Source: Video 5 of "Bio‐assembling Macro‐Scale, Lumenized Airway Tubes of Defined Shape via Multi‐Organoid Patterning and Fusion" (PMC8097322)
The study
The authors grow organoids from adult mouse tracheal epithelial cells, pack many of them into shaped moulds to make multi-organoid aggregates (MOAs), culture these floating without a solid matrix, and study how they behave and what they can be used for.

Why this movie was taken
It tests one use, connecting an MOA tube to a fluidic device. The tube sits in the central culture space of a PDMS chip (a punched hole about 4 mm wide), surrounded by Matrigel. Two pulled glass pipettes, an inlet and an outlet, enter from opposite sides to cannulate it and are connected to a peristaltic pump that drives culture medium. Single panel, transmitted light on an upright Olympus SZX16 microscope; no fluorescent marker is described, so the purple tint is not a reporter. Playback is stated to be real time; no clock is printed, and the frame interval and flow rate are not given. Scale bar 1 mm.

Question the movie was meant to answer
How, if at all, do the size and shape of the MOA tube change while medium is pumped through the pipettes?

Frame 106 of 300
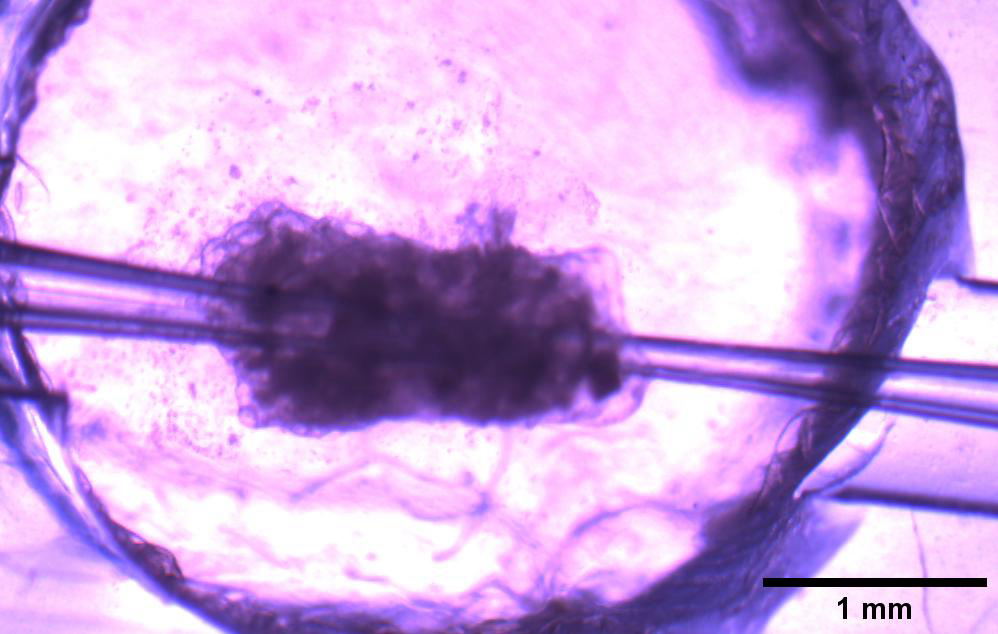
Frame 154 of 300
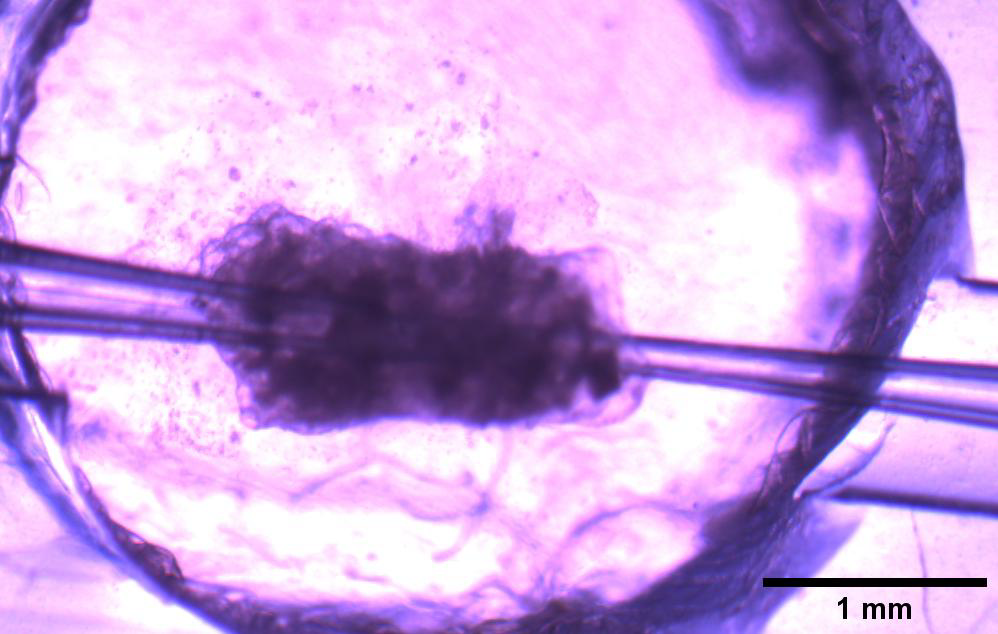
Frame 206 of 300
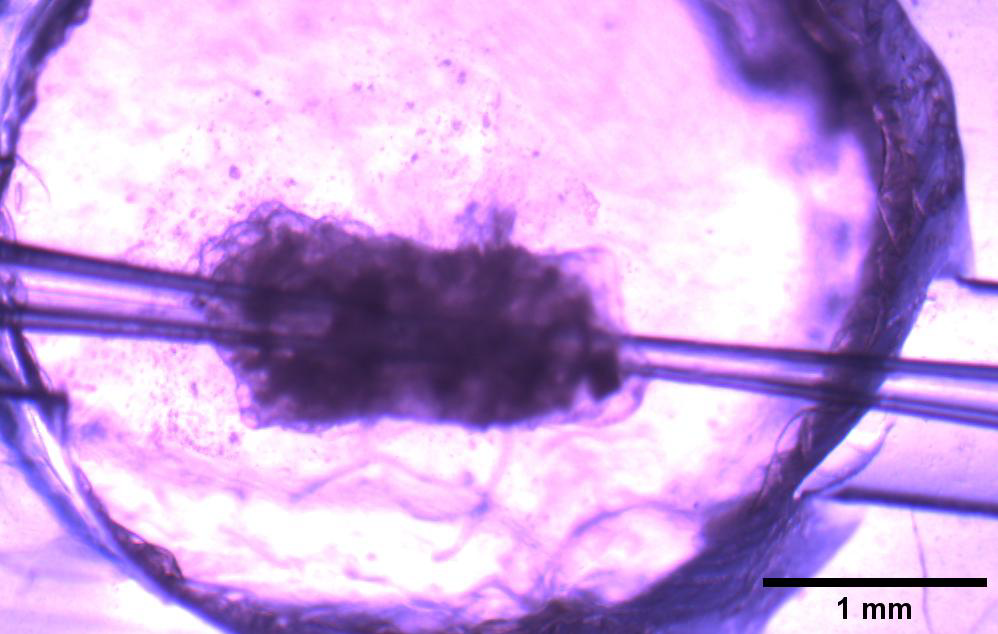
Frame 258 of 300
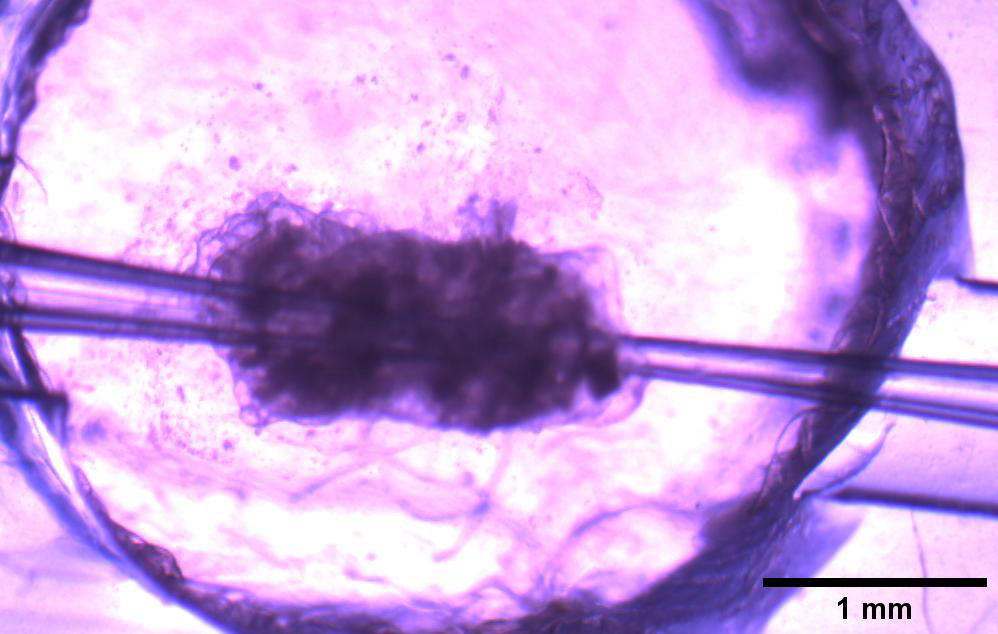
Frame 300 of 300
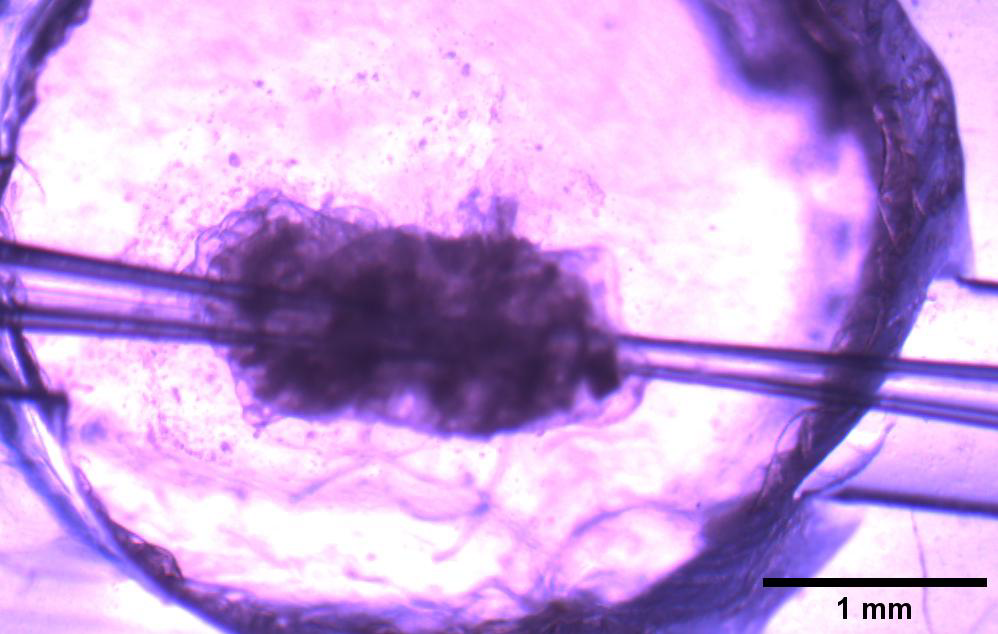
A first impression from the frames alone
One stretch of wall loses its pulse stepwise while the tube keeps filling. The flank opens fully in frame 146, stays indented in frames 171 and 197, and hardly moves at its middle after frame 271, while other wall areas still pulse. Strokes drop out, return almost complete at frame 224, then vanish. Such all-or-none behaviour fits a buckled fold with a threshold (snap-through) better than uniform stiffening. Adhesion between facing epithelial surfaces, local blockage by the pipette or loose tissue, or falling pressure are alternatives. If the cause is folding, a soft organoid tube under pulsatile flow could lose part of its perfused surface without tearing.

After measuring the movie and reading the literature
One tube wall stops opening while others pulse
In one lab-grown airway tube pumped with medium, a stretch of wall that buckles inward between strokes begins to miss its outward swing, returns on some strokes, then stays folded in while the opposite wall keeps pulsing; why it stops was not tested.

What could not be tested comes first. Pressure was not recorded, the lumen was not sectioned, and five frames per stroke cannot separate a threshold from slow peeling. The first reader's refuting test, graded opening, came out partly against snap-through.

The observation itself stands, for one flank of one tube. The tube, made of fused mouse airway organoids, is filled by a peristaltic pump. Its lower flank bulges outward before pumping, and once pumping is established buckles inward at every trough. It swung out on 29 of 29 strokes before frame 165, on 8 of 12 in frames 165-225, and on 0 of 13 afterwards, apart from a partial return at frame 271. Restricting to strokes sampled at the same pump phase gives the same picture (9/9, 6/6, 6/9, 0/5, 0/3 from frame 40 on). Image drift, focus change and splicing were excluded. The opposite wall kept pulsing, as far after frame 272 as early on, and peak area recovered from 1.63 to 1.75 mm2 with the flank shut.

The mechanism is less secure. From frame 40 to 164 the swing declines gradually and in step with the other walls, as falling load would produce. Only in frames 165-225 does that link vanish, with open and closed strokes at overlapping upper-wall amplitudes, on 12 strokes. Opening becomes late, in 0 of 15, then 4 of 9, then 5 of 8 opening strokes, which suits a threshold, but equally slow peeling. Strict hysteresis appears in at most 2 of 8 strokes, and the gap in the amplitude distribution is modest. I put a threshold-or-time-limited fold at about 0.45 and true bistable snap-through at 0.2.

A translucent layer thickens outside the flank as opening fails, perhaps leaked fluid. It was also present in frames 44-70, when all strokes opened, so it is not sufficient. The resting outline shifts over the same period, and lower-right motion is smallest at the end; both leave room for lower load on this side.

The paper reports synchronous expansion and relaxation and plots 7 s of whole-tube area, probably the first 50-55 frames, before the loss. Figure S9 shows only the setup. Buckling of soft tubes and cyclically perfused organoids are known. What remains new is one example of regional drop-out in a perfused organoid tube, which a whole-tube area trace would not show separately. Cause is untested; stepped pressure with fast optical sectioning would decide.

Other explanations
(a) Leak or fluid pocket between the dense wall and an outer film or gel face: about 0.2 as main cause. For: a translucent layer grows outside the flank at troughs from about 10 to 25 px in f205-263. Against: the same layer (18-25 px) is present at all six troughs measured in f44-70, when every stroke opened fully, and nearly absent when the decline starts; gel beyond does not measurably move.
(b) Adhesion or slow peeling of facing epithelium, or wall on glass: about 0.2. For: increasingly late opening (0/15, 4/9, 5/8), constant rest edge. Untested: lumen not resolved.
(c) Plug, loose tissue or suction at a pipette tip: about 0.1. Bubbles were present early (f9); no plug seen.
(d) Slow roll or handover of load to the upper wall: seen as a concurrent shape change (upper rest edge about 13 px outward, lower left about 13 px inward, f200-294); cause or consequence unknown.
(e) Falling drive: probably contributes to the graded decline in f40-164 (amplitudes and peak area fall together). Not sufficient for the final loss: upper-wall strokes of 39-46 px after f272 with 0 of 4 flank openings. Lower-right amplitude, however, is lowest then (8-10 px), which speaks for lower load on that side.
(f) Aliasing, focus, drift, splice: excluded.
(g) Uniform stiffening of the whole tube: not supported; 38 px return at f224 and continued upper-wall motion.

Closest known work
Nearest for the mechanics: PMC10250313 (opened, passages): collapsible-tube simulation in which a soft tube buckles inward at a critical negative pressure and then its walls touch. Same: local inward buckling of a soft tube. Differs: static loading, no flow, treated as second-order.
Nearest for the preparation: PMC8779378 (opened, passages): capillary-perfused human intestinal organoid under cyclic injection and withdrawal, strain about 1.7% (9.3% in earlier versions). Same: pumped organoid expanding and relaxing. Differs: no regional fold or drop-out in the passages read.
PMC8097322 (source, opened): same movie, whole-tube pulsing only.
PMC12246029 (opened, passages): local collapse in soft tubes can persist or spread below the initiating pressure; simulation.
PMC11999871 (opened, passages): history-dependent open or closed crypts in intestinal organoids, abrupt closure within 20 min; cell-tension feedback, not a pump on a seconds scale.
PMC9922547 (abstract only): viscoelastic shells stay inverted, then snap back after a delay.
Left as new: one example of regional loss of pulsing, with late then intermittent re-opening, in a perfused organoid tube.

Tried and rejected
Strict all-or-none opening: not supported; graded in f40-164, intermediate strokes, and the amplitude gap is only modestly larger than others. Hysteresis as an established finding: withdrawn, 2 of 8 strokes at best. Aliasing by matched phase: rejected. Drift, splice, focus: rejected. Falling drive as sole cause: rejected for the late loss, kept as a contributor early. An open-versus-closed comparison in f150-230 (11 vs 5 strokes) gave no difference in upper-wall amplitude at x=380-440 (p=0.44) or lower-right amplitude (p=0.11), but closed strokes had larger upper-right amplitude (25.9 vs 21.4 px, p=0.005) and smaller peak area (1.67 vs 1.72 mm2, p=0.019); smaller area follows in part from the flank itself being closed. Lumen-window brightness as an independent readout: weak (r=0.31), dropped. Upper and left gel block-matching unstable, dropped. Automatic tracking of the thin line failed in many frames; layer thickness after f279 unreliable. Texture tracking for roll was dominated by static background. Outer pocket as sole cause: rejected.

